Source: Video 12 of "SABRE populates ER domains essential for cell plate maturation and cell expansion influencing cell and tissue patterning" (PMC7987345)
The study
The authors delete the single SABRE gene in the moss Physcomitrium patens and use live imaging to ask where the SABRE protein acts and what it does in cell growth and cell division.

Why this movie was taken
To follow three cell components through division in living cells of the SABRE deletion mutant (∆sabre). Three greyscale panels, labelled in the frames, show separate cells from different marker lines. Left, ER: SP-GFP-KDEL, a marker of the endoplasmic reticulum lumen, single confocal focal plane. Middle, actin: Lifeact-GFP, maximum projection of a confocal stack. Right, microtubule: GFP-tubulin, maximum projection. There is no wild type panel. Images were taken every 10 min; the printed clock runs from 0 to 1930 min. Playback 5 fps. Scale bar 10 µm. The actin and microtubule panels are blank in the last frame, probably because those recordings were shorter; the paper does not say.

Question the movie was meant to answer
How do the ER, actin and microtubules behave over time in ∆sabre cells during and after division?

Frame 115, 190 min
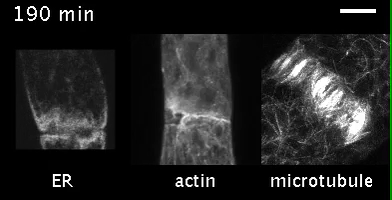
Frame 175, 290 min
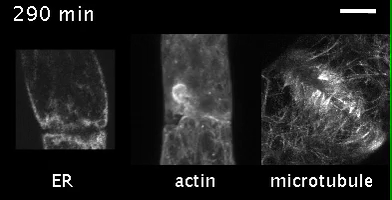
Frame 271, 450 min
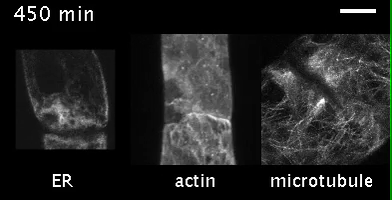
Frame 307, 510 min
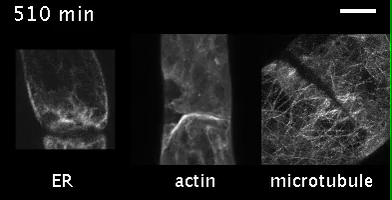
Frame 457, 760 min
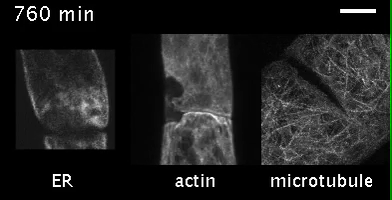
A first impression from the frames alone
A short-lived actin ring marks the place where a second void later opens and darkens. Frames: Lifeact forms a ring about 4 µm across at 290 min, which is gone by 330 min. By 380 min a rounded void sits at about that place against the same side wall; it enlarges and becomes sharply dark by 710-760 min. Inference: actin may coat membrane that delivers or encloses wall material, so the defect could be seeded by a discrete event away from the original plate gap. Alternatives are a vacuole arriving at the site or an actin stress response. This is one case, sampled every 10 min.

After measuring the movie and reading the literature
Actin ring flashes where a later void grows
In one moss cell whose division is failing, a small ring of actin flares beside the faulty new wall and a pocket without fluorescence later grows at almost the same spot, but only one of three such rings did this, and the authors already report actin flashes as brown material invades the cell.

The tests that would settle the cause cannot be run: this cell has no membrane, vacuole or callose marker, and no other opened movie shows actin. Within the movie, the count goes against a general rule: of three clear rings that can be followed, one (290 min) has a lasting void at its centre. The 440 min ring leaves none, and the 50 min ring has only the existing plate gap beside it.

The ring itself is real. At 290 min an incomplete bright shell, about 4 µm across, sits in the upper daughter near the left wall, with rim contrast 0.58 against a control median of 0.16, though one control box at the late void front was higher. It becomes diffuse, is ring-like again at 320 min, and is gone at 330 min. The cell does not drift.

The match of place is real too. The lasting void is centred about 1.5 µm from the ring, towards the wall, and the ring site ends up darker than 97% of positions in the upper cell. The timing is looser than it looks. A pocket can be seen from about 340-380 min, but raw signal at the ring centre only returns to baseline then, and falls clearly below it from about 460 min.

The idea that the ring seeds a defect away from the plate is weak. A gap at the same wall is visible from about 70 min, and an actin cloud climbs from it before the ring appears. Flash brightness does not predict later darkness over 90 positions, and the ring interior is bright. In favour, a strip of cytoplasm separates the upper void from the plate gap at 430-610 min, so a separate start is not excluded.

My reading, inferred, is that actin gathers at the front of material spreading from the failed plate; the 440 min ring does not fit neatly, since it lies away from the void edge. Brown material grows as rounded lobes in other cells in Video 5 and Figure 3D.

The paper largely has this: it describes a gap invading the cytoplasm with flashes of Lifeact-GFP, and Figure 7B prints this ring and void. Figures 3, 8 and 2 supplement 1 add no actin ring data. Actin around wall deposits is known in Arabidopsis under fungal attack. What is left is one measured coincidence of place in one cell.

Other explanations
1) A discrete actin-coated pocket seeds the upper void apart from the plate gap. For: 1.5-1.7 µm offset; upper void becomes the darkest zone; two zones at 430-610 min. Against: 1 of 3 rings only; plate gap and climbing actin cloud came first; bright ring interior; raw signal falls clearly below baseline only from about 460 min, 140 min or more after the ring. About 10%. 2) Vacuole arriving, briefly wrapped by actin. For: rounded dark bodies elsewhere in this cell. Against: the void stays at the wall for over 600 min and deepens in a maximum projection. No vacuole marker. About 8%. 3) Chance: an actin stress flash in a region that would darken anyway. For: 38 of 253 left-side positions darken, flashes do not predict darkness overall (Spearman -0.15, p 0.16), 2 of 3 rings have no void at their centre. Against: the ring site lies in the darkest 3% of positions. About 12%. 4) Drift, splice or saturation: not supported.

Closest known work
Nearest: PMC7987345 (source; opened by passages): same cell, same ring and void in Fig. 7B, flashes with the invading gap. Left as new: only the measured match of place between one ring and the later upper void, with its failure at two other rings. PMC6041470 (opened by passages): Lifeact shows a coronal actin network around cell wall appositions in Arabidopsis under fungal attack; actin around a wall deposit, but a pathogen response, not failed division. PMC2435237 (opened by passages): roughly circular actin patch, about 10 µm, at a needle contact site, dispersing when the needle is lifted; no void. Not opened, abstracts only: PMC9531028 (actin patches and papillae), PMC9497110 (actin rings in wound repair), PMC2490694 (actin and cell plate).

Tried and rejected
An automated ring detector needing 6 of 8 bright octants missed the visible 290 min ring and was discarded for a centre-and-radius fit with control boxes. My first reading that the site darkens immediately after the ring was narrowed: with three references and raw grey the early dip is mostly brightening elsewhere. Ring-predicts-void as a rule was rejected (1 of 3; correlation not significant). Threshold masks lose the void at 380 min because bright actin at the wall overlaps it. The a check printout was cut at 520 min; only earlier values were seen. Needed but impossible here: membrane, vacuole and callose markers in the same cell, 1 min imaging, many ∆sabre cells, latrunculin.

